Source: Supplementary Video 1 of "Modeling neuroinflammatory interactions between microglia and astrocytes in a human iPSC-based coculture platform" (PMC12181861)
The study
The authors grow human iPSC-derived microglia and astrocytes in ordinary dishes and in a microfluidic device, apply inflammatory stimuli, and examine how the two cell types respond alone and together. The PDMS device has two side compartments for microglia and a middle microglia–astrocyte compartment, joined by microtunnels 250 µm long, 10 µm wide and 3.5 µm high.

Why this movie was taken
It is part of the basic description of the device. It is a greyscale time-lapse, apparently transmitted light with no fluorescent marker, of the microtunnels running horizontally between two compartments. Yellow, green and blue arrows were added by the authors to point out individual microglia. Images are stated to cover 1 hour at 10-minute intervals; the file seems to hold more distinct frames than that gives, so exact frame timing is unsure. No clock or scale bar is visible in the frames seen. Which side is the microglia compartment, and whether any stimulus was given, is not stated for this movie.

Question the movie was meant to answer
How do microglia behave at and around the microtunnels over about an hour?

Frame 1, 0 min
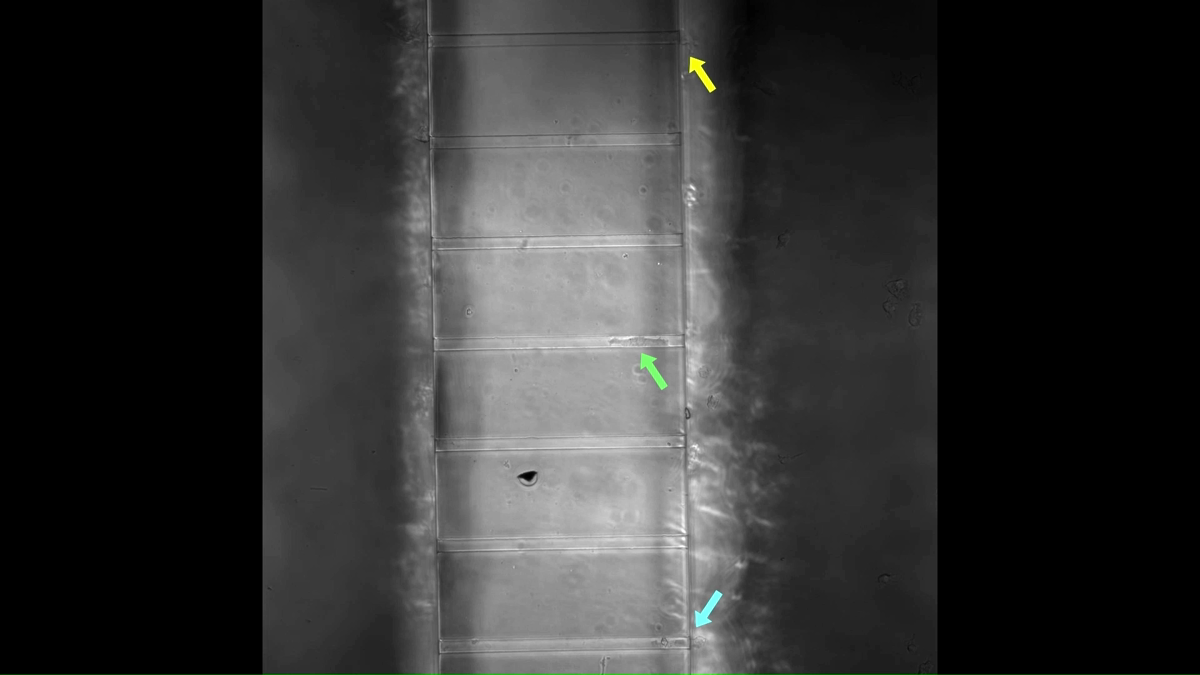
Microglia, the brain's resident immune cells, are being tested here on whether they can squeeze between compartments. The human iPSC-derived cells live in chambers joined by microtunnels 10 µm wide and only 3.5 µm high, so a cell can enter only by flattening and elongating. In other settings, microglia and related leukocytes push an actin-rich front forward and may contract the rear with myosin, while the nucleus, the stiffest large part, limits passage. Dendritic cells in channels 8 µm wide and 4 µm high, however, kept their speed with myosin II blocked (PMC6474329), so contraction may matter less at this width. Gradients of ADP can steer iPSC-derived microglia (PMC12424127), but no stimulus is stated here, so any movement could be spontaneous exploration.

At the start, one microglion is already inside a central tunnel. Its granular body is moulded to the channel and stretched over roughly 60 µm, from about 17 to 75 µm inside the nearer mouth, which shows that the cell tolerates the confinement. Its direction of travel cannot be told from one frame. At the two other marked mouths, on the same side, a ruffled cell lies just outside one end tunnel, and a compact cell lies outside the other with dark material, probably its process, in the first 15 µm. Granular, probably cellular material also lies outside some opposite mouths, including that of the ruffled cell's tunnel, so both sides hold candidate cells. Contrast comes from refraction alone, so identity rests partly on the authors' arrows.

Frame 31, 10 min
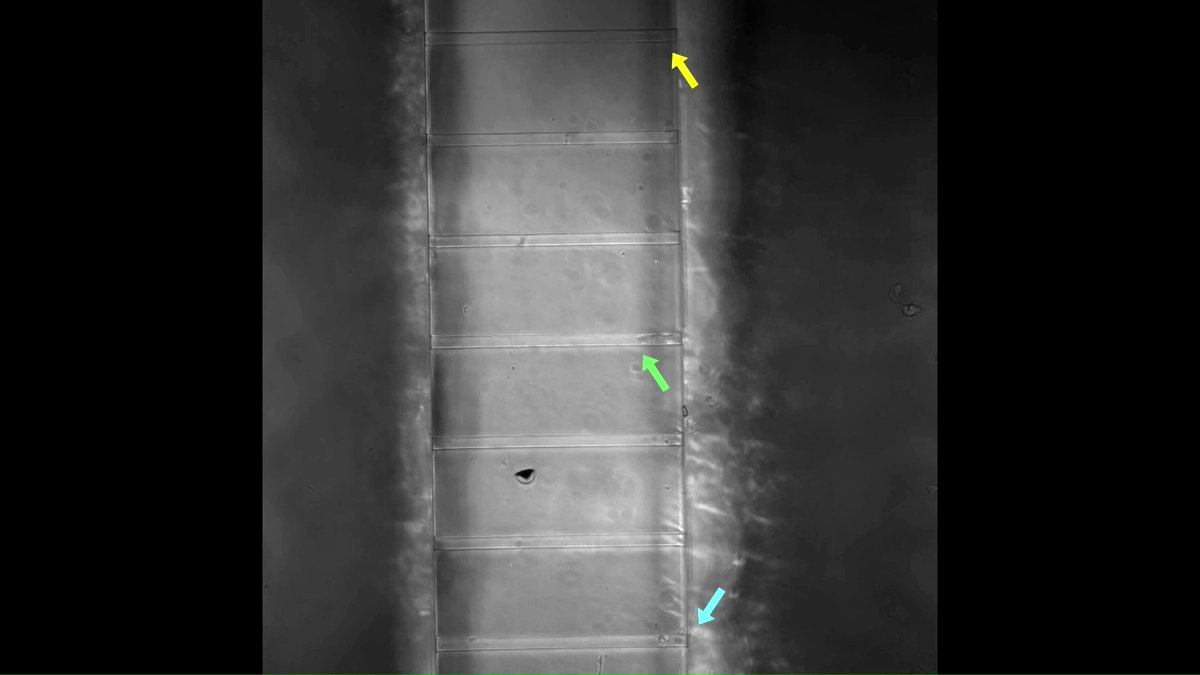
Three microglia are using three tunnels differently: one backs toward its mouth while two go in. The central microglion's deeper end has drawn back by about 30 µm, to roughly 44 µm from the mouth, while its other end has moved nearer the entrance, leaving a body closer to 40 µm long than 60 µm. Confinement therefore does not trap it or commit it to going deeper. Its front probably now faces the mouth, with the long rear being pulled in; whether this is a reversal or the end of a crossing is unknown.

The ruffled cell outside the end tunnel has left that spot, and faint granular material now lies inside the same tunnel, reaching about 85 µm in. It is barely visible, but with the authors' marker it is best read as the cell entering as a very thin sheet. In an unmarked tunnel next to the central one, granular cytoplasm now extends about 30 µm inside. Entry and retreat in the same interval argue against flow pushing all the cells, and marks on the device stay put.

The changes appear as one step at the end of the interval. Averaged over ten minutes the central cell's retreat is about 3 µm/min and the entry about 8 µm/min, within the roughly 5 µm/min, with bursts near 10, reported for iPSC-derived microglia (PMC12424127). In the adjoining compartment, two cells change outline without travelling far.

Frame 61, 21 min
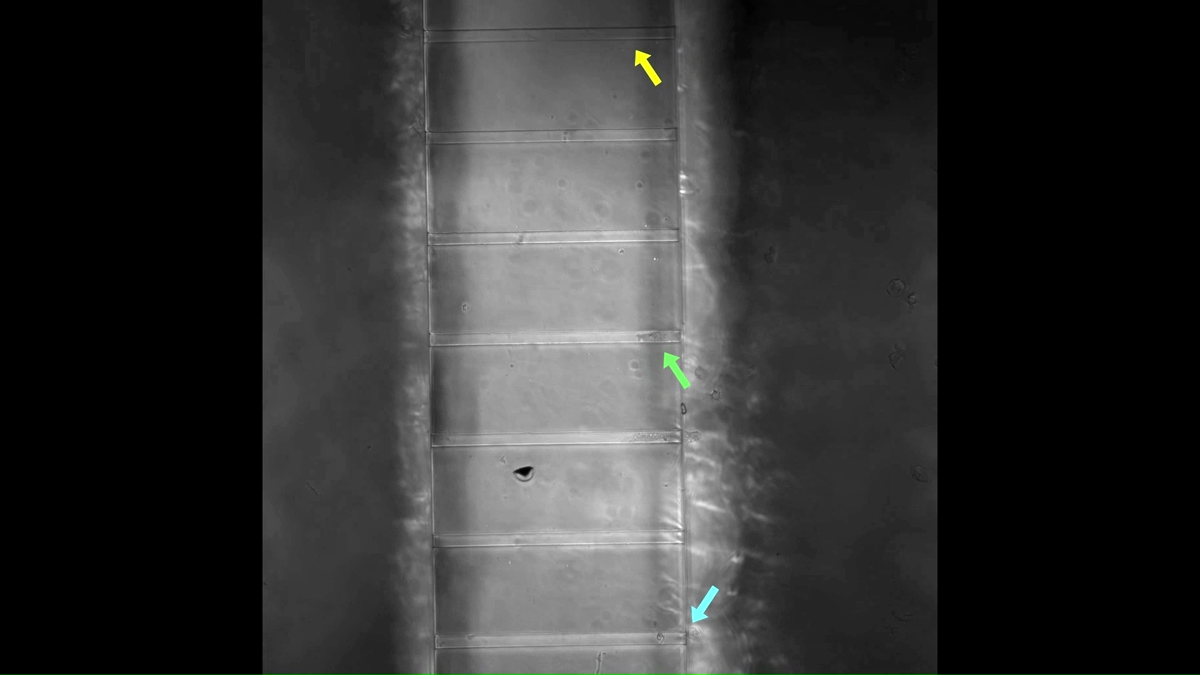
One microglion is now travelling deep into its tunnel while the others work near their mouths. In the end tunnel, the faint cell's leading material lies roughly 165 µm from the mouth it entered, against about 85 µm ten minutes earlier. It shows only as a slanted dark edge, some mottling and a break in the channel's wall line, so it is probably pressed almost flat. The advance again averages about 8 µm/min, which suggests steady travel in one direction, not probing. The authors' marker lies well behind this front.

The central microglion has paused near its mouth instead of leaving. Its deeper end stays within a micrometre or two of where it was, while its granular body fills the last stretch to the entrance more evenly. Probably its cytoplasm is being redistributed while the inner end stays anchored; the nucleus could be the obstacle, but it cannot be seen.

One tunnel over, the unmarked cell pushes further inward. Its granular cytoplasm now reaches about 48 µm, some 18 µm deeper than before, and a rounded body sits just outside the same mouth, so the cell appears to straddle the entrance with most of its bulk still in the chamber.

In the open compartment, cells have shifted and more are visible, so microglia there are motile too.

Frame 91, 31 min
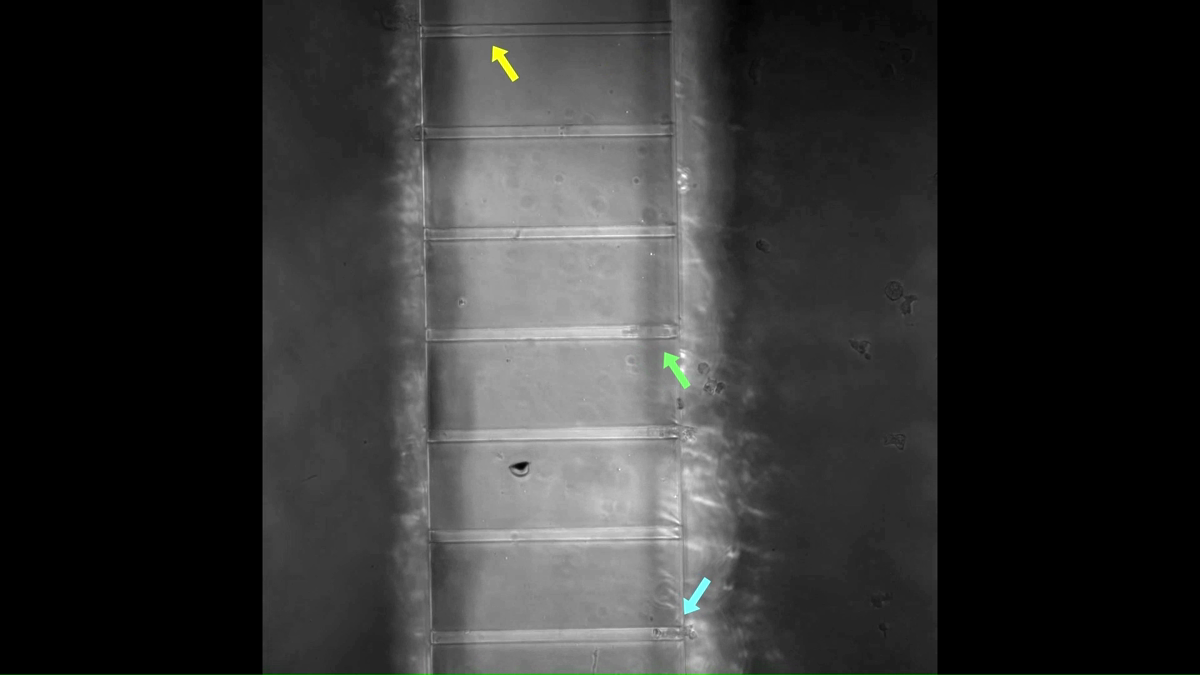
The microglion in the end tunnel has reached the far side of its passage. Its body can now be resolved, stretched along roughly 95 µm of the channel from the far mouth backward, with darker cytoplasm toward that mouth. Its leading end has advanced about another 80 µm, again some 8 µm/min, so the cell has kept one direction along almost the whole 250 µm. Such a long, thin shape fits a cell confined on every side and pulling a trailing body behind its front. That speed lies within the bursts of about 10 µm/min reported for iPSC-derived microglia (PMC12424127).

The first microglion remains lodged near its entrance. A thin inner tip now reaches about 50 µm from the mouth, up to 10 µm farther than before, but the focus has changed, so real extension is uncertain. The unmarked cell's granular cytoplasm has drawn back from about 48 to 31 µm, so its push inward may have been only a probe.

In the marked tunnel at the opposite end of the row, cytoplasm now runs continuously through the mouth to a compact particle about 27 µm inside. That particle has stayed in the same place since the start, so it is probably lodged debris and not the cell's front. The cell seems to be extending a process up to it, although sharper focus may also have revealed material already there.

In the chamber, one cell has moved about 35 µm toward the tunnels.

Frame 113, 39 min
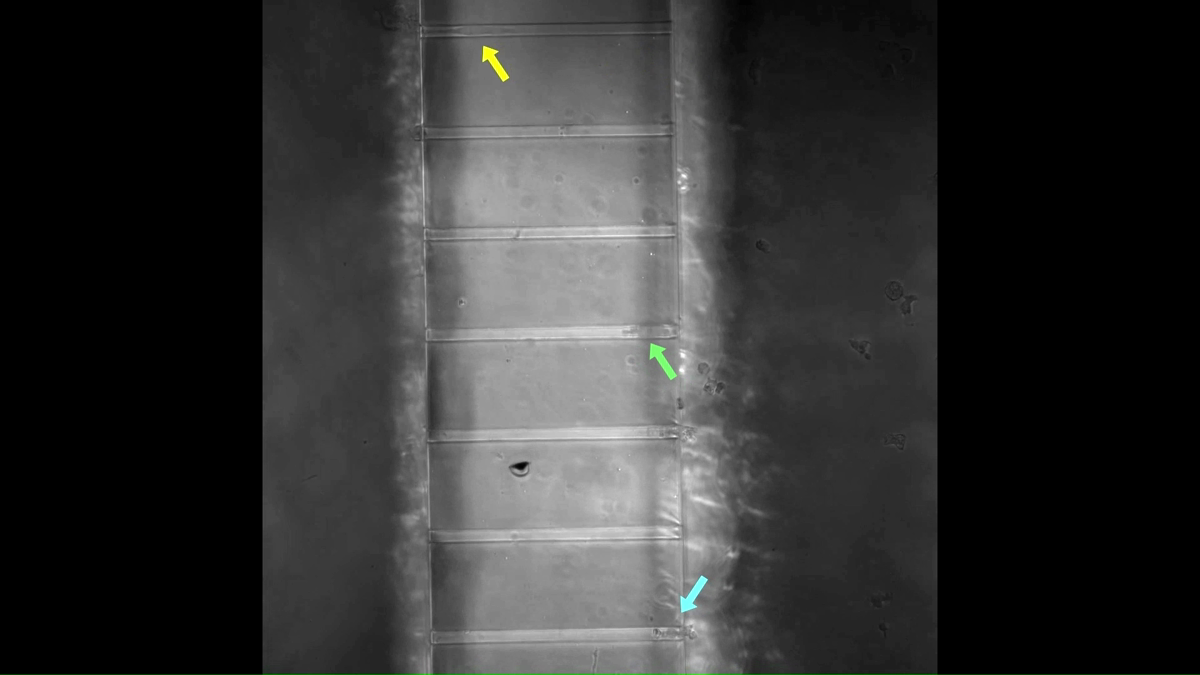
The microglia show no detectable change over these eight minutes. The crossing cell still lies stretched back from the far mouth of its tunnel, the first cell's inner tip is still about 50 µm inside its mouth, the unmarked cell still lies across its entrance, and the cell in the opposite end tunnel keeps the same reach inward. Even the granules and the outlines of cells in the open chamber are unchanged. Living microglia usually ruffle and shift organelles within minutes, so this stillness means that one exposure is being held between the 10-minute captures. It therefore cannot be read as a pause, arrest or loss of motility.

The authors' marker for the first cell slides inward by roughly 15 µm while the cell does not move, and the crossing cell's marker shifts about 10–15 µm toward the far mouth in the same way. The markers are moved by hand ahead of the next exposure, so they do not report movement here. If they anticipate what comes next, the first microglion may be turning back into the tunnel, but no reversal is visible yet.

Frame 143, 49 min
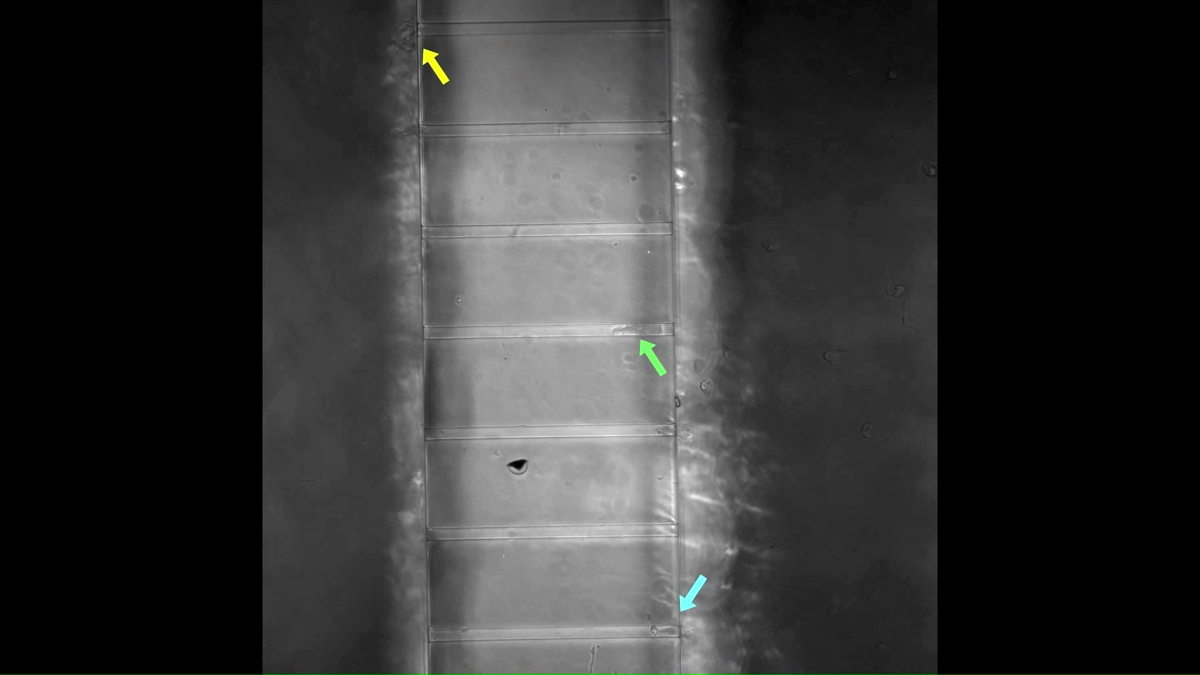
One microglion has most likely completed its crossing, while another has turned back inward. The end tunnel is now clear of the stretched body that reached its far mouth, and a bulky, ruffled, granular mass has gathered just outside that mouth, where less was visible before. The simplest reading is that the cell has emerged and spread from its thin confined form. Granular material was already near this mouth earlier, so how much of the mass is the arriving cell is uncertain, and the exit itself falls between exposures.

The microglion in the central tunnel now reaches about 60 µm from its mouth, some 10 µm farther in, and ends in a smoother, sharply outlined tip, while its outer end lies about 13 µm inside the entrance. Its earlier retreat was therefore a reversal rather than an exit. Probably actin is now pushing that inner end forward, with the cell switching polarity along the only axis the channel allows. A focus change sharpens the edges, but the outer end's move inward supports a real displacement.

The neighbouring cell's dense cytoplasm reaches only about 20 µm in, consistent with a failed probe. The opposite end-tunnel cell still holds a process between its mouth and the fixed particle. In the chamber, two cells have each moved about 30 µm, with changes of outline. All this arrives in a single step early in the interval, so speeds are ten-minute averages.

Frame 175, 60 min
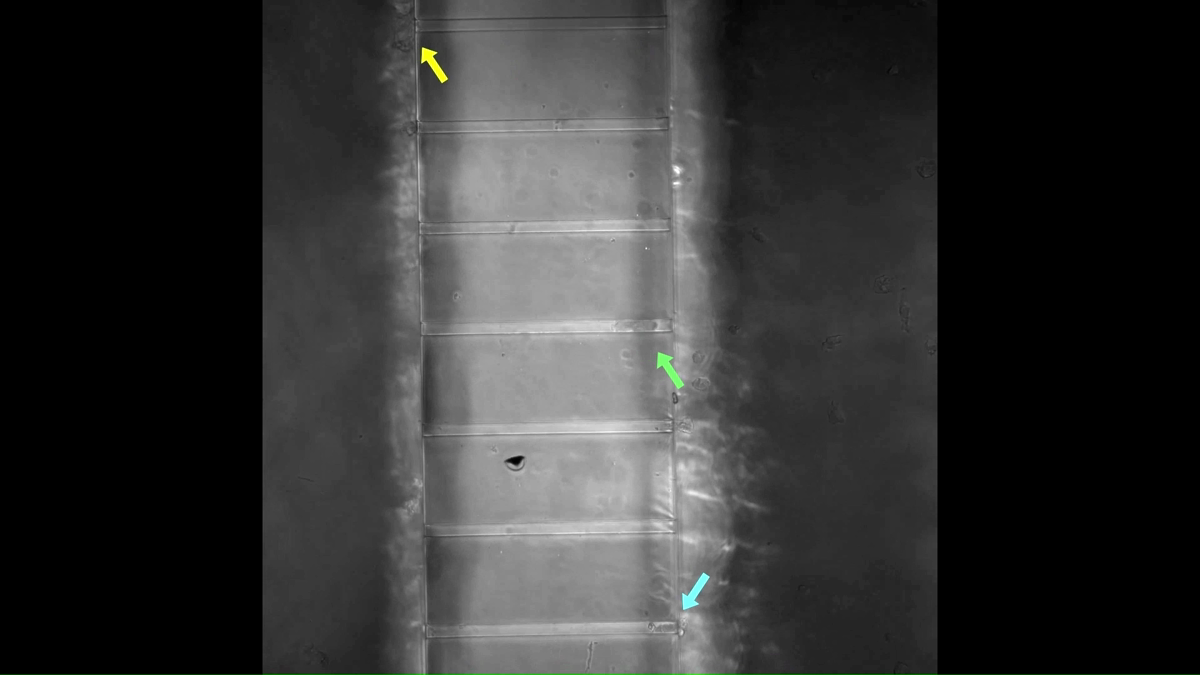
The remaining microglia are probing the tunnels and not following the cell that crossed. The central microglion has stopped advancing: its inner end lies about 56 µm from the mouth, about 5 µm back, and its outer end has hardly moved, still roughly 15 µm inside. The sharp inner tip has given way to a blunter, granular body filling the channel. Probably the inward front has stalled, though a focus change contributes to the altered texture. The actin-driven push suggested for the inward turn is therefore brief at most.

The neighbouring cell has pulled nearly all its granular cytoplasm out and sits compactly outside its mouth, strengthening the reading of a failed probe. In the opposite end tunnel, cytoplasm fills most of the channel's width from near the mouth to the fixed particle, and a bright rounded part of the cell sits at the entrance. The cell has gone no deeper than the particle, which may block it or may be what it is examining.

Beyond the far mouth of the crossed tunnel, the tunnel stays empty and the granular mass has spread along the wall by some 10 µm or less, as a cell free of confinement might do. Another small rounded cell sits at the adjacent far mouth, so entrances are visited from both sides. Chamber microglia have shifted by roughly 10–30 µm, so motility persists. These changes appear together early, then hold; the central marker's later slide has no matching cell movement.

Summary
Microglia must flatten and elongate to use passages 10 µm wide and 3.5 µm high. From other work, an actin-driven front and a deformable nucleus probably make this possible; myosin contraction may be dispensable at this width, as it is in dendritic cells (PMC6474329). None of these is visible here.

The file holds six exposures, about ten minutes apart, each held until the next, so every change is a ten-minute step. One microglion crosses. It lies outside an end tunnel at 0 min, and its faint leading material reaches about 85 µm by 10 min and 165 µm by 21 min. By 31 min its body is stretched over about 95 µm back from the far mouth. In the next exposure, seen at 49 min, the tunnel is empty and a granular mass sits outside the far mouth. A second, central microglion reaches about 75 µm from its mouth at 0 min, retreats about 30 µm by 10 min, stays near the mouth, extends inward again to about 60 µm by 49 min, and stalls by 60 min. An unmarked neighbour pushes in to 30 µm by 10 min and 48 µm by 21 min, then withdraws almost fully by 60 min. A cell at the opposite end tunnel keeps extending into the first 10–27 µm, never past a fixed particle. In the adjoining chamber, some microglia travel about 30 µm per ten minutes.

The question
The movie answers the question largely. Microglia cross, reverse within, probe and sit at the tunnels, and stay motile in the adjoining chamber. This agrees with the authors' description of one cell migrating through and two sensing entrances, although the central one is well inside its tunnel from the start. The frames at 0, 10, 21, 31 and 49 min show the crossing; those at 0, 10 and 49 min show the central cell's retreat and renewed extension. The crossing cell is faint before 31 min and its exit falls between exposures, with other granular material already near the far mouth, so the final step is inferred. Its average of about 8 µm/min agrees with the 5–10 µm/min reported for iPSC-derived microglia (PMC12424127). Crossing frequency, direction of attraction and any effect of stimulation cannot be judged from so few cells.

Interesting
First, the central microglion reverses inside a channel too narrow to turn around in, so its front and rear probably exchange roles. In other tightly confined cells, reversal needs actin polymerization at the new front and can be triggered by fluid forces (PMC11495937). Here neighbours move in opposite directions, which argues against one shared flow. I am confident of the reversal but not the mechanism. Imaging F-actin and myosin reporters every 30 seconds, with and without myosin or Arp2/3 inhibition, would test it.

Second, one cell runs the full 250 µm while the other resolved cells get no deeper than about 75 µm. The channel size therefore does not forbid passage. The difference could lie in persistence of polarity, nuclear stiffness, local cues or lodged debris. This is tentative, with four cells over one hour. A nuclear dye, tunnels of different heights and lamin A/C manipulation would separate these explanations.

Third, neighbouring microglia behave differently, and probable cells visit mouths on both sides, although the authors mark only one side at the start. Local exploration could explain this; a weak gradient is not excluded. I am fairly sure of the pattern, unsure of its cause. Counting cells in both chambers and tracking many tunnels with and without an ADP or C5a gradient would test this.

